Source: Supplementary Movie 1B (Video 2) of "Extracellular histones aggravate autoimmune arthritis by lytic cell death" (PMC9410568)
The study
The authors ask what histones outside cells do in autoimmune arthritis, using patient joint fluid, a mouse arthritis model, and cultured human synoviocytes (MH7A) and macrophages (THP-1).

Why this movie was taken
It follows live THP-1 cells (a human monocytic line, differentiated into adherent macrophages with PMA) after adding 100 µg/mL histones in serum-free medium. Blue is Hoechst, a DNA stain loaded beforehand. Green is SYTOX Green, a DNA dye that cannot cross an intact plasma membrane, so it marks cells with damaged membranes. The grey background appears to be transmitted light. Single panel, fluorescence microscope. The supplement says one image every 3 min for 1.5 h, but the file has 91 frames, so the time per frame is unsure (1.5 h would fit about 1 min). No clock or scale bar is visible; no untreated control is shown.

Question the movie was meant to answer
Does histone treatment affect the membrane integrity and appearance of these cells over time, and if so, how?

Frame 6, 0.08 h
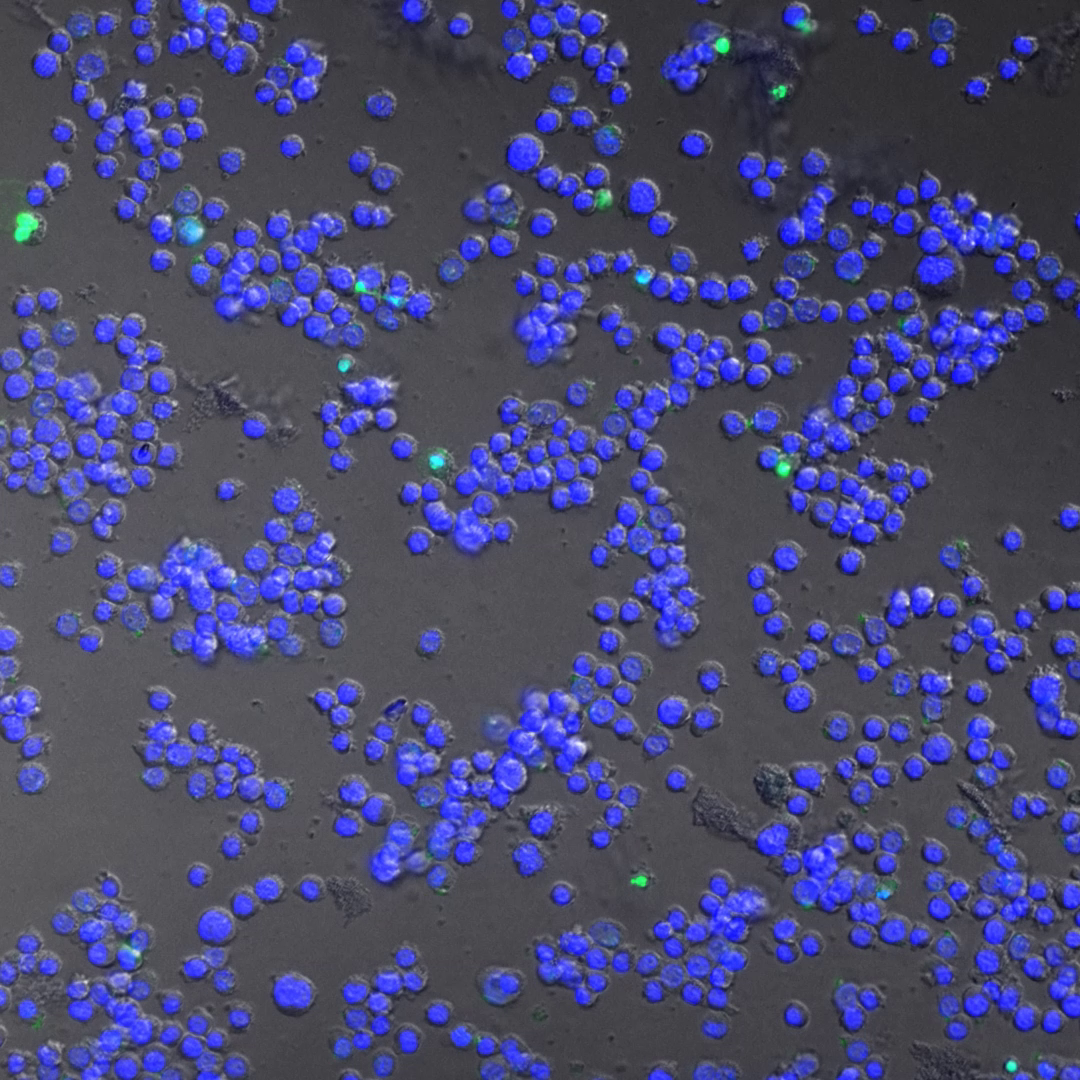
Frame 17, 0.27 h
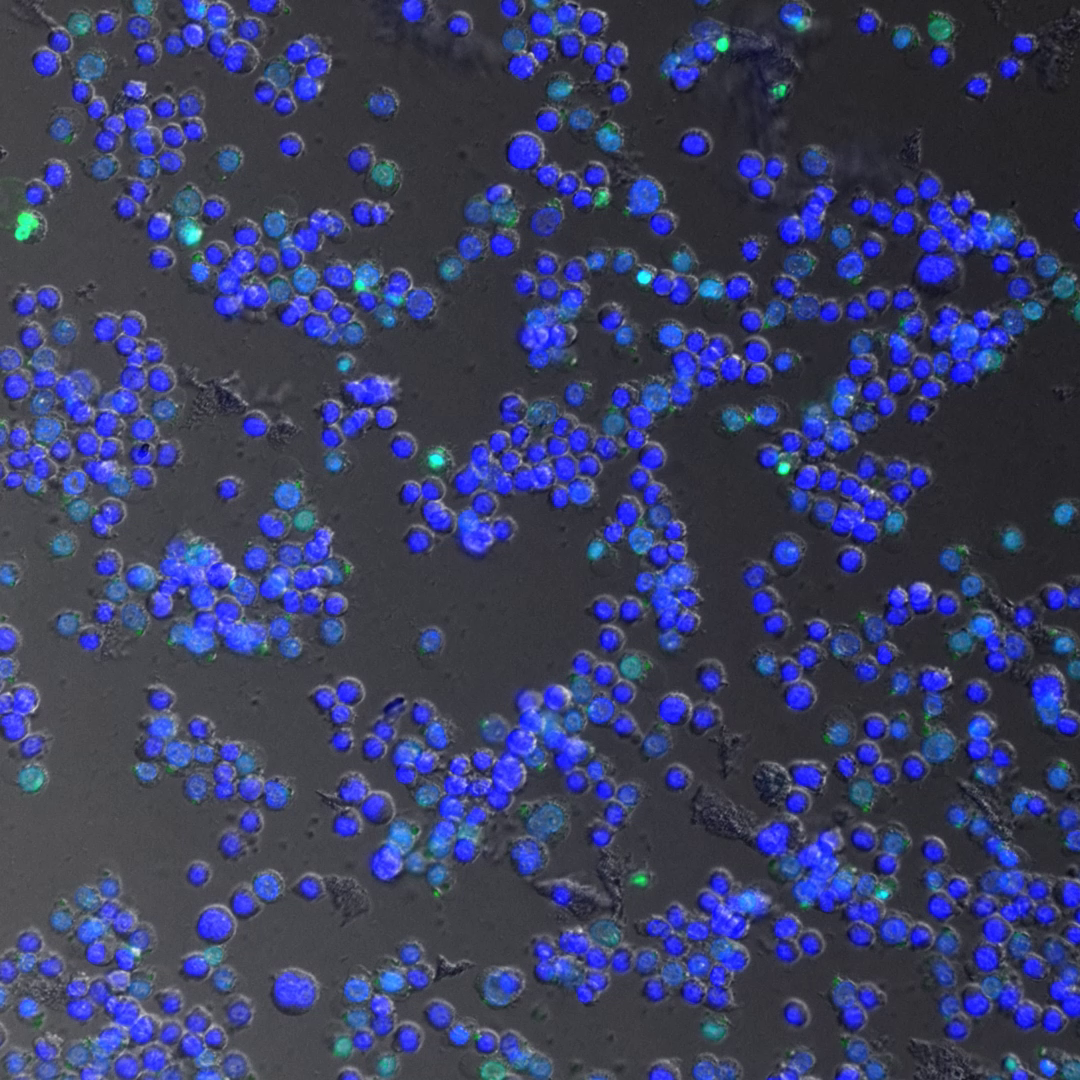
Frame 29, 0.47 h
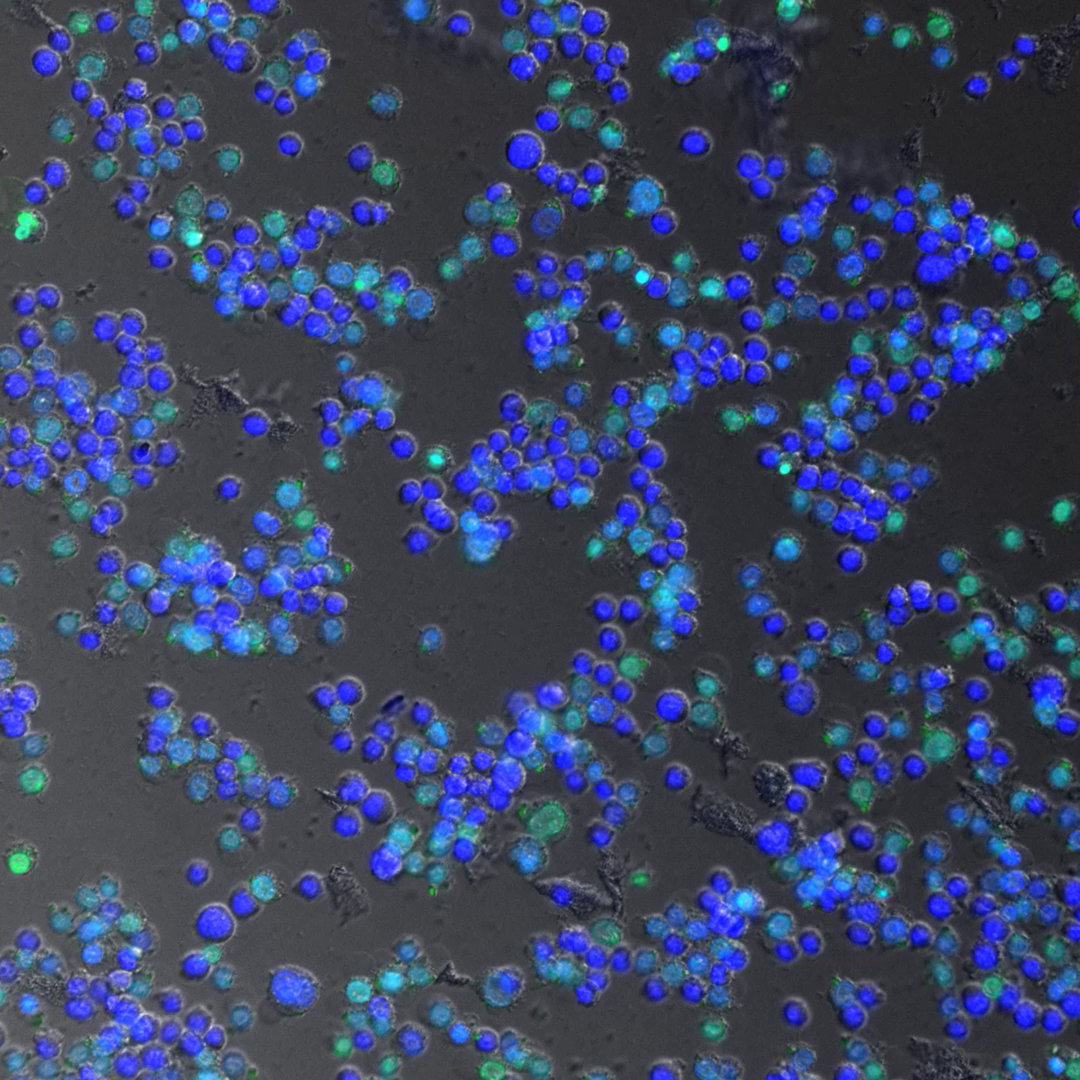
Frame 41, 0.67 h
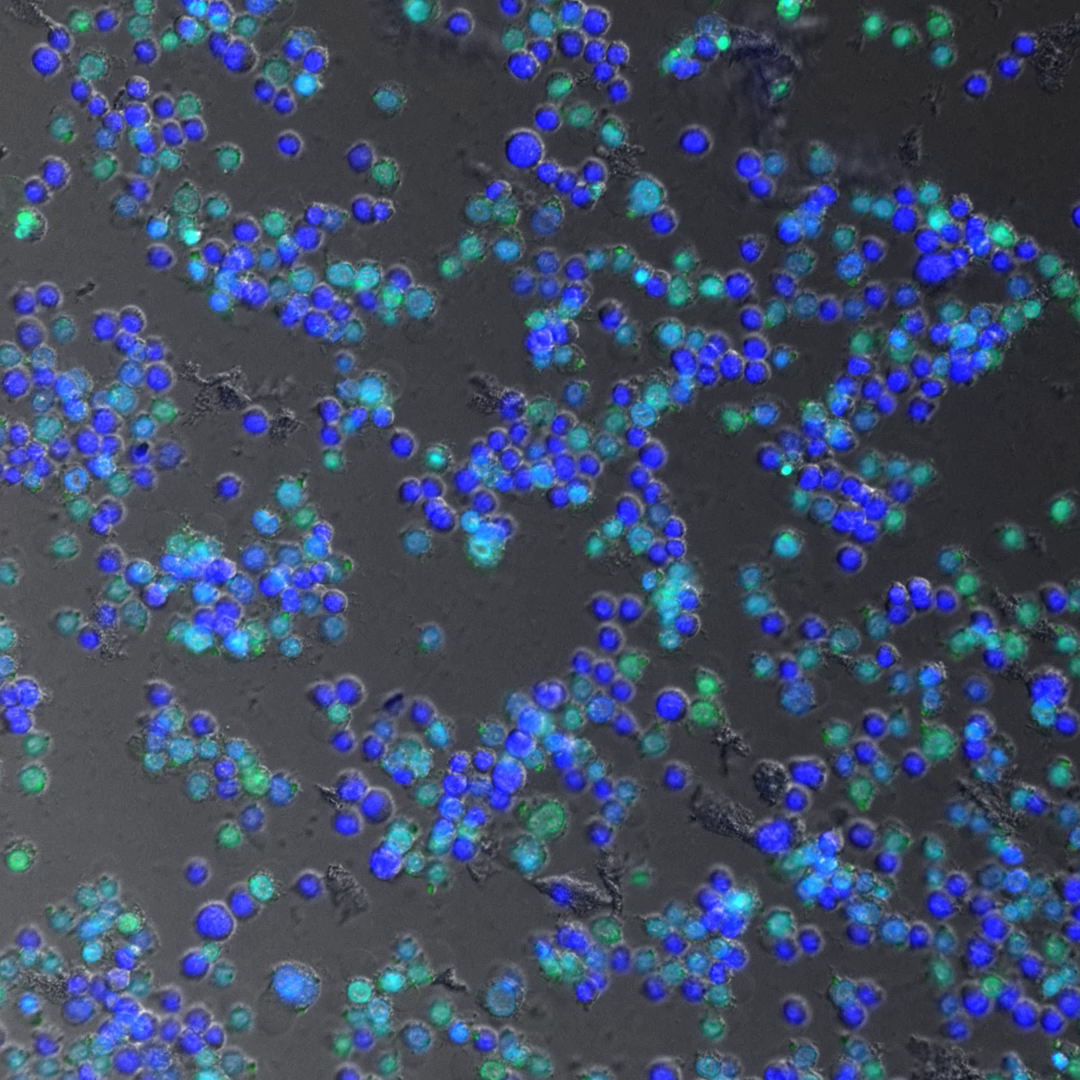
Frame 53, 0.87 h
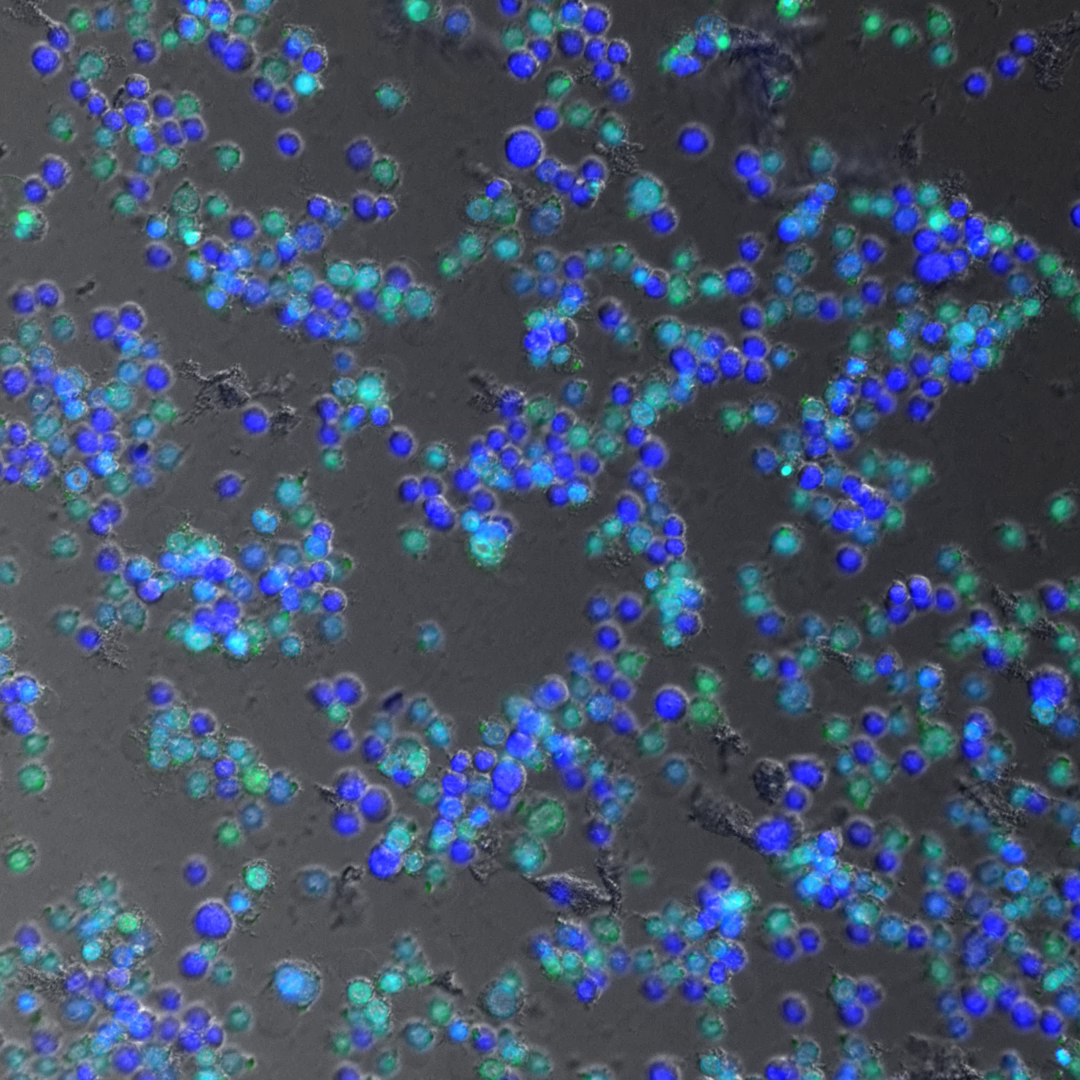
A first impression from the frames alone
SYTOX-positive specks and caps lie outside nuclei, some before nuclear filling. Frames show small SYTOX-bright specks at cell edges from about 0.03-0.08 h. In the pair, a persistent speck or strand sits between the cells before their nuclei fill. A later isolated permeable cell carries a brighter patch to one side. SYTOX reports nucleic acid, so this may be extracellular DNA tethered by surface-bound histones, leaked chromatin or mitochondrial DNA, or dye in a local membrane lesion. Histone-DNA complexes on the surface could concentrate damage where they sit.

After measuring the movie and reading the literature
Green spots at cell edges mark early-dying cells
Within the first few frames, small spots of a dead-cell dye appear at one edge of some histone-treated macrophages, and 64 of 74 cells with such a spot at frame 4 had dye-filled nuclei by frame 20, against 186 of 555 cells without one.

No control movie, nuclease or labelled histone is available, so what follows is about where and when dye appears in one THP-1 movie. Cause and mechanism are untested.

Histones kill these macrophages quickly. The paper counts SYTOX-positive cells; the movie also shows where the dye first appears. The first reader was right about the specks. By frame 4 there are 99 new ones, 67 outside the nuclear mask and almost all beside a cell, while cell-free background does not change. A speck sits at one edge, typically moves 2 px in 15 frames and brightens. In my best match to the described pair, one flanking nucleus fills at frame 10 and the other never does.

The specks mark cells already being damaged. Of 74 cells with a frame-4 speck, 64 fill by frame 20, against 186 of 555 others, and 66 of 74 fill before the mean of their three nearest neighbours. Specks clearly outside the nucleus give the same result, 41 of 46. But 'before nuclear filling' must be narrowed: only 22 of the 74 nuclei were still dark at frame 4, and 14 of those filled by frame 20, against 116 of 482. Nuclear Hoechst had paled in 46 of 74. Over the whole movie the order is looser: 26% of detected peaks follow filling, and many nuclei fill without an earlier peak.

The best account is local dye entry through a failing part of the membrane, with binding to nearby nucleic acid. The nuclear half facing the speck is brighter at filling in 74 of 93 distance-matched cells, against 21 of 33 unfilled neighbours (p=0.014), so some of the bias is stray light. The bias does not shrink in size ten frames later, and the specks do not spread, which simple diffusion would not predict. Specks have far less Hoechst than equally SYTOX-bright nuclei, which suggests RNA, but slightly more than the rest of the cell edge, so DNA stays possible. A surface patch of histone and nucleic acid may coexist with local entry.

The synoviocyte movie has fewer, later spots. The paper's Figure 2A shows this field at 0 and 1.5 h only; nothing read there, or in Figures 3 and 4, mentions the specks.

The nearest known result is SYTOX entering at an ultrasound-made pore and then the nucleus from that side (PMC5574961). Patchy dye uptake and membrane histone puncta are known for histones. What is left is the persistent patch and its link with early filling: a new case of a known kind. Labelled histone with SYTOX, plus RNase or DNase and untreated cells, would decide.

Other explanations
1) Surface histone patch holding nucleic acid, concentrating damage (about 22%). For: immediate, persistent, one-sided; labelled histones form membrane puncta as PI enters neutrophils (PMC7366688). Against: two boxes of settled granular deposit, plausibly histone precipitate, are SYTOX-dark (median -1 to 1; two other boxes contain cells and are uninformative). Histone is not labelled. May coexist with local entry.
2) Leaked chromatin, extracellular or mitochondrial DNA (about 13%). For: slight Hoechst excess at specks. Against: far less Hoechst than nuclei of equal SYTOX; hardly any free of cells. Hoechst displacement by SYTOX or lack of free Hoechst could hide DNA.
3) Adherent debris (about 6%). For: 56 peaks exist in frame 1. Against: those were excluded, and debris does not explain early filling of the host.
4) Drift, focus, compression or bleed from a faintly filling nucleus (about 4%). Drift is 0 px by frame 3, and specks clearly outside nuclei give the same fate result (41 of 46). Late defocus makes late caps less reliable.

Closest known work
Nearest: PMC5574961 (passages opened): SYTOX Green appears at an ultrasound-made pore, spreads in cytosol, then enters the nucleus from the pore side after about 1 min. Same dye, order and direction; different cause, and its spot spreads while these persist.
PMC12338662 (passages opened): histone-treated endothelial cells take up dye in a patchy fashion, often from one or more regions before spreading. Same agent; the dye is FM1-43, a membrane dye; no nuclear timing found.
PMC7366688 (passages opened): labelled histone puncta on the membrane coincide with PI entry in neutrophils at 3 h. Supports focal histone; no speck-then-nucleus order found.
PMC7461478 (passages opened): H4 permeabilises neutrophils, by flow cytometry.
PMC2568956 and PMC11732447: abstract openings only.
Left as new: persistent focal SYTOX patches on histone-treated macrophages and their link with early nuclear filling.

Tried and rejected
Specks as settled granular deposit: disfavoured on two boxes only. Specks as chromatin: disfavoured, not excluded.
Went against the reading: the looser all-movie onset (ring peak >6, 456 cells implied by the same selection not counted separately) gives speck first in 63%, same frame 12%, after filling in 26%, median lag 2 frames; Hoechst paling came before the speck in 36% of 511 cells; 51% of never-filling cells had a ring peak by frame 60. Crowded rings catch neighbours' signal, so I rely on early, new peaks, but this limits the claim to early specks. Only 64% of 402 nuclei filling in frames 8-60 had a preceding peak (27% of matched unfilled cells). Of less crowded cells with a speck by frame 13 and an unfilled nucleus, 23 of 104 never filled (8 of 101 by frame 4; a check, selection requires speck before fill). Speck site prefers textured cell edge only weakly (rank 0.62, p=0.003).

